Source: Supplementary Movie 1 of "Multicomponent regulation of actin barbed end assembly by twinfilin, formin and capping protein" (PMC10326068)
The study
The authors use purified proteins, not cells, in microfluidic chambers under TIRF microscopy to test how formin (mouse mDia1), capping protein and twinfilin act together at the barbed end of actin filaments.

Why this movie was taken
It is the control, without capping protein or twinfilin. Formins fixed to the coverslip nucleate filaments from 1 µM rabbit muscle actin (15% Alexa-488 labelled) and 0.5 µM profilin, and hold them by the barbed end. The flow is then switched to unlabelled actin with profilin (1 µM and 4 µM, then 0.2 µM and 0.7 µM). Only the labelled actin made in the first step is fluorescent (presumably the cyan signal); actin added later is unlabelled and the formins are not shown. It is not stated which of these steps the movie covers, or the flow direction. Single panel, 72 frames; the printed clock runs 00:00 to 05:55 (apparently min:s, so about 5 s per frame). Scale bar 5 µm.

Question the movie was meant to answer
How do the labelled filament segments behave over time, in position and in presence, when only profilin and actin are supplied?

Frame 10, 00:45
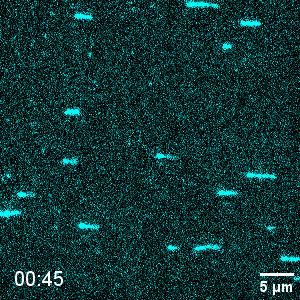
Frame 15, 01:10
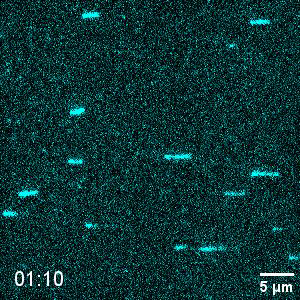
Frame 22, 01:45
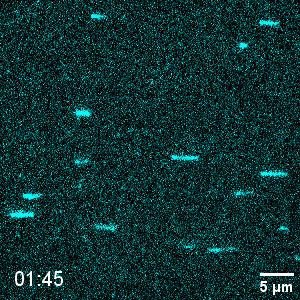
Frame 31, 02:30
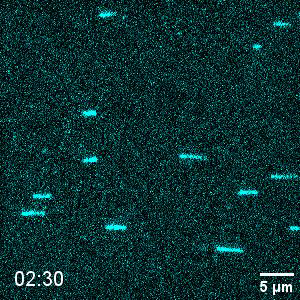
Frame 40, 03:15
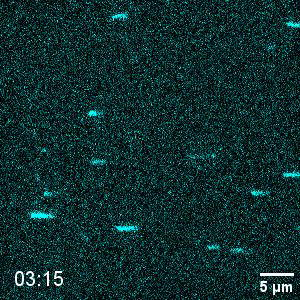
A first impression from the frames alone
Stopped filaments restart at their ordinary speed with no catch-up jump, which favours true growth arrest over a stuck tether. Frames: the right-hand segment moves about 2.8 µm from 00:45 to 01:50, is nearly still until about 02:30, then moves about 1 µm by 02:50 and keeps near its former speed. The left-edge segment leaves its stop and moves steadily at about 0.04 µm/s. Neither leaps forward. Established: formins can keep elongating a filament that is held elsewhere, which then buckles. Inference: if the dark tether had been glued downstream while the formin kept inserting actin, about 1.5 µm of hidden slack should have snapped out on release. Its absence suggests insertion itself stopped, or that sticking was so close to the formin that the short stub could not buckle. This narrows the cause left open in the notes, and matters because such a stop without capping protein could be scored as a capped, paused formin.

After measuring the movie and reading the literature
Stalled actin filaments restart without a catch-up jump
In a control movie without capping protein, three of twelve tracked actin filaments stop lengthening for about 30 seconds or more, and the two seen to restart do so without a jump, but only one of them can show that growth itself paused, and the cause of the pause is untested.

What cannot be tested comes first: no formin, dark actin or capping protein is visible, so the cause of these stops is open.

A formin fixed to the glass inserts dark actin behind a labelled segment, so the segment's motion reports insertion. Of twelve tracked segments, three stop for about 30 s or more: the two named and one the reader did not list, which halts at frame 60 and is still halted when the movie ends. Two restart, both without a jump.

Only one of those two is informative. The right-hand segment runs at 46.6±1.1 nm/s, halts for about 31 s and resumes at 48.2±2.1 nm/s, staying 1.5 µm behind its own course. Its jump at release is -0.02±0.15 µm, at most 0.38±0.13. Shifting pixels to imitate a snap in three other segments gave 0.9-1.6 µm, close to the truth, and about zero without it. So sudden release of 1.5 µm, or even 1 µm, is very unlikely. The left-hand segment had at most 0.3 µm of dark stub, too stiff to buckle (inference), so it says nothing about the cause.

Several measurements count against a clean arrest. Neighbours slow at the same time. Afterwards they run at 0.85 of their earlier speed while the right-hand segment does not slow, gaining 1.00±0.64 µm on them by frame 58; gradual recovery is therefore not excluded. Its sideways motion is smallest during the stop, which suggests surface contact. A fourth segment, held for about five frames, jumps 0.63±0.14 µm, possibly a stuck filament released.

Arrest and sticking are not opposites. A contact near the formin, or one that blocks rotation of this biotin-anchored formin (compare PMC5698482), could stop insertion and store no slack. I put that at about 45%, trace capping protein at 25%, gradual slack recovery at 12% and an intrinsic stall at 10%. Two of six tracks in movie 3, where capping protein is present, stop and restart in the same way, so motion alone cannot tell them apart; none of seven does in movie 2.

The paper's control kymograph and rate plot do not show such stops, though its rate plot has a slow tail. The field knows them: PMC5969902 excluded anchored-formin filaments that stuck or stalled. What is left as new is a no-jump measurement on one filament. For this movie, the practical point is that 3 of 12 filaments pause without added capping protein.

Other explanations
1. Trace capping protein (from muscle actin or flow lines): about 25%. For: the same motion in 2 of 6 movie 3 tracks; mDia1-CP complexes last 149±12 s on average and some resume. Against: no CP added; not testable.
2. Stuck downstream while insertion continued, slack recovered gradually (for example by repeated partial sticking): about 12%. For: gain on neighbours of 1.00±0.64 µm by frame 58. Against: flow should pull slack out in seconds (inference); the segment's own speed is unchanged (46.6±1.1 vs 48.2±2.1 nm/s).
3. Intrinsic formin stall or damaged subunit: about 10%. Against: free labelled mDia1 without CP shows no noticeable pauses, most none in PMC4660045.
4. Stuck downstream with slack released at once: about 4% for the right segment (controls detect it). Open for the left segment; possible for 243R.
5. Shared flow or monomer dip, drift, or tracking error: about 4%. For: neighbours slow at frames 23-30. Against: none of them stops then, and static spots stay put.

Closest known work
NEAREST: PMC5969902 (opened): anchored mDia1 under flow; filaments that seemed to stick or, with anchored formins, appeared to stall were excluded, with movies cited. Same phenomenon. Left as new here: only a no-jump measurement on one informative filament.
PMC4660058 (opened): mDia1 filaments arrest with CP and resume; same motion, CP added.
PMC4660045 (opened): free labelled mDia1 without CP, mostly no appreciable pauses, occasional stops put down to possible photodamage.
PMC5698482 (opened): slow elongation of biotin-mDia1 on streptavidin, attributed to restrained rotation; tweezers, no profilin, slowing rather than a reversible stop.
PMC7109186 (opened): review; anchoring points limit relaxation of torsion.

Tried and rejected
Stage drift; repeated frames; fixed-length fit hiding growth (free-edge fits); gluing of the whole labelled segment (flicker continues in the right-hand stop; the left is steady but so are other short-tether filaments); a fixed-threshold step search (similar steps in moving tracks). Corrected on re-check: the third stop was first left out because frames after 60 had been cut from that track, and the gain relative to neighbours had not been computed.

